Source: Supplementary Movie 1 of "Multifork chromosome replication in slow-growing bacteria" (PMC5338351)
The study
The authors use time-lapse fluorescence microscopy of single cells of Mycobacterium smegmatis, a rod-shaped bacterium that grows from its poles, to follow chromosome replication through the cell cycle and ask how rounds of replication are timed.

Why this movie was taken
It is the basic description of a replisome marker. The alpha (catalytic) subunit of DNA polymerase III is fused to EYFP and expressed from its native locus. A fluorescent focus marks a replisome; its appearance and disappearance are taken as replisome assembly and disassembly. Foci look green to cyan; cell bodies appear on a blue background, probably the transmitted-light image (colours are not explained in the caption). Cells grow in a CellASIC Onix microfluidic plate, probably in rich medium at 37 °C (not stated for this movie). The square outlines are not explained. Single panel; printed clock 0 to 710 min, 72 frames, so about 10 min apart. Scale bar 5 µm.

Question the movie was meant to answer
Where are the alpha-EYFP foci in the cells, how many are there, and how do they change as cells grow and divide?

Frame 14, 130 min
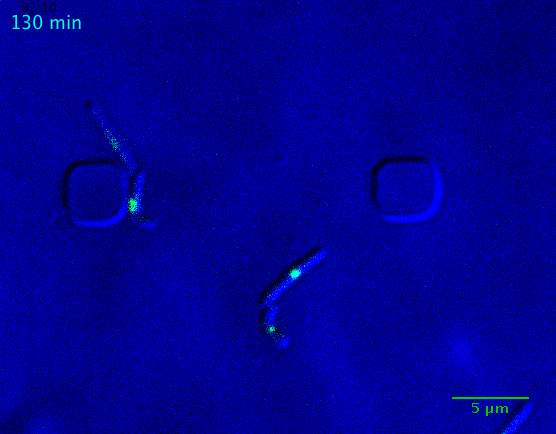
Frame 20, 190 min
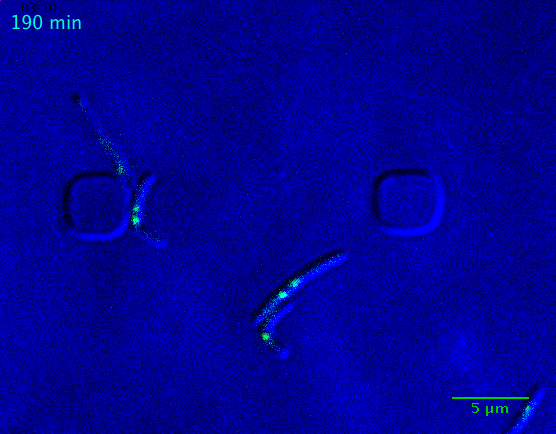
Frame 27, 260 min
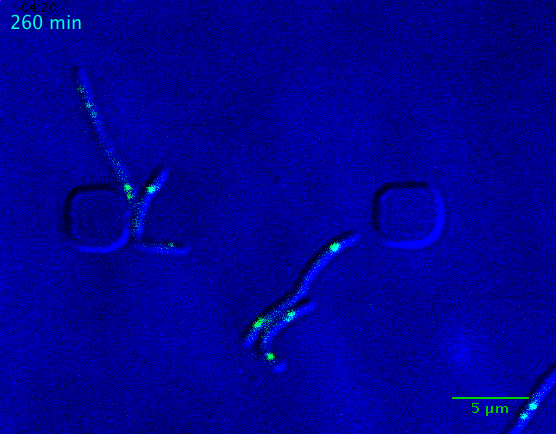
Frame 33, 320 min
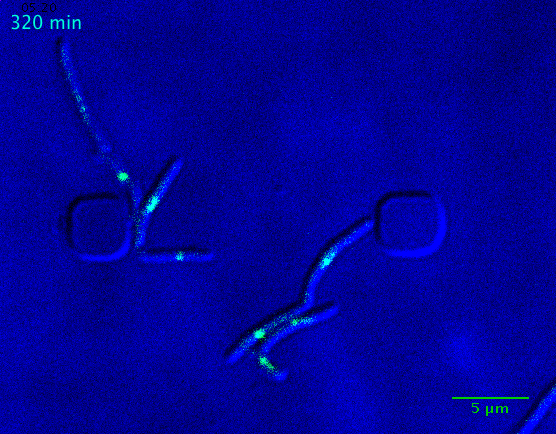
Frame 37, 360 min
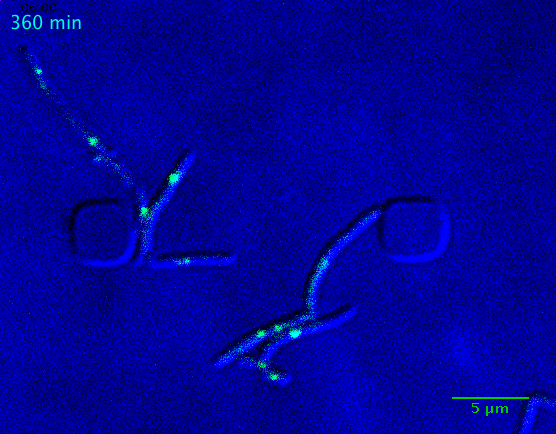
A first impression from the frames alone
Cytoplasm seems partitioned within about 10 min of replication ending, well before the rod bends. Frames: alpha-EYFP is dispersed along the whole rod at 210 min. At 220 min a focus sits near the outer pole and the outer half is nearly empty of dispersed signal, while the inner half stays speckled until its own focus forms at about 230-240. The rod kinks only by about 250-260. Established: a free cytoplasmic protein should equalise between connected halves within seconds. Inference: a barrier had already closed, so compartmentalisation precedes or coincides with the next initiation and may even precede termination. The founder pairs show similar one-sided depletion at 40-80 min. The polymerase marker therefore also reports septum closure, a use the background does not mention. DNA-bound polymerase held in the inner half could mimic this.

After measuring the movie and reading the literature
Loose polymerase turns one-sided before daughters separate
In 2 of 4 dividing mycobacterial cells measured, one half lost its loose DNA polymerase into a new replication spot while the other half stayed speckled for one or two frames before the rod bent, but whether a wall had already closed between the halves was not tested and the edge seen is not at the later division site.

The key tests come first. These cells carry no septum marker and no free fluorescent protein, so a closed barrier was not tested. The one location test the movie allows went against the claim, and one-sided signal also occurs long before division.

What is seen: in the longer central sister at 210 min there is no focus, and loose alpha-EYFP is equal in both halves (pixel occupancy 0.32 and 0.35). At 220 min a focus lies near the outer pole; the outer half falls to 0.12 and the inner stays at 0.32. At 230 min the inner focus appears and the inner half falls to 0.08. The rod is smooth until 240 min and bent at 250 min. Measuring only the side away from the neighbour gives the same result. The left founder also shows one-sided loss (0.01 v 0.29, then 0.03 v 0.32). The lower founder and movie 2 do not. One-sided loss thus occurs in 2 of 4 divisions measured, and an unchanged opposite half in 1 of 4.

What speaks for a wall: replisome polymerase in this species exchanges in about 8 s, so a connected pool should even out between frames; that step is inference. Separation takes milliseconds following septation, and Fig 2d of the source shows a membrane band in a still straight cell. Closure before the bend is therefore expected in any case.

What speaks against: the step at 220 min is 52 px from the inner pole, but the later bend is at 73-74 px. They would coincide only if nearly all growth between was at the inner pole. The founder step is also displaced into its brighter half. In the same central sister, 3 of 10 earlier frames with a mid-cell focus are at least as one-sided, and a fourth about equal. In the left founder the step exists before any focus, and the brighter half rises as the other falls. The display is thresholded and clipped.

My reading is a closed septum plus loose polymerase lying mainly over nucleoids, about 45%; nucleoid-held or uneven polymerase without a wall, about 35%. Closure before termination has no support. The marker cannot be taken as a reporter of septum closure.

The source text follows foci only. The nearest opened paper, PMC11237743, reports the same loss and return of foci; only the brief difference in loose signal is left as new. A membrane dye and half-cell bleaching of a free protein at 1-2 min intervals would decide.

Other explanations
1) Nucleoid-held or uneven polymerase without a closed barrier, about 35%. FOR: step inside the brighter half; equally strong one-sidedness at frames 12, 13, 15 and about 17, in mid-replication; step in the left founder before any focus. AGAINST: 8 s exchange at the fork (measured on replisome foci, not the non-focal pool) and the flat inner level at frames 22-23. 2) Assembled replisomes that are moving, blurred or out of focus look like speckle, about 10%. FOR: thresholded display, 10 min frames. AGAINST: speckle spread over about 3 um. 3) Neighbour blur, tilt or display threshold, about 10%. FOR: neighbour beside the inner half, clipped display. AGAINST: far-side band agrees and the left founder has no neighbouring cell, though it touches a pillar. Movie 2 frames 16-18 (extra focus during replication; left 0.05-0.09, right 0.08-0.16) is too dim to serve as a control either way.

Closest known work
Nearest opened: PMC11237743 (passages): M. smegmatis DnaE1 foci disappear at mid-cell and reappear at the one- and three-quarter positions late in the cycle; FRAP exchange about 8 s. Same protein and sequence; what is left as new is only the one-frame difference in loose signal between halves. PMC5871693 (opened, passages): review; a fraction of cells re-initiate before division (E period), and the septum forms between termini shortly before division; no polymerase pool. PMC4999543 (opened, passages): M. smegmatis separates within about 10-20 ms following septation, so closure before the bend is already expected; no replication marker. PMC6978421 (opened, passages): abrupt division at the septum; no replication. PMC5338351 (source, opened). The Wag31-GFP study cited by the source was not opened.

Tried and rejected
Neighbour bleed-through as sole cause: not supported (far-side band). Slope instead of step at frame 23: step fits modestly better (R2 0.55 v 0.40 full band; 0.31 v 0.24 far side). Step at the later kink: failed. Closure before termination: not supported (frame 22). One-sidedness as a stand-alone report of closure: rejected by frames 12-17. Movie 2 as a repeat: rejected; frame 20 has 0.20 v 0.16 with a mid-rod focus, frame 21 has foci in both halves. Lower founder: no one-sided pool. Upper-left rod, frames 33-38: viewed, too crowded to measure. Signal conservation per half: not attempted, foci clipped.

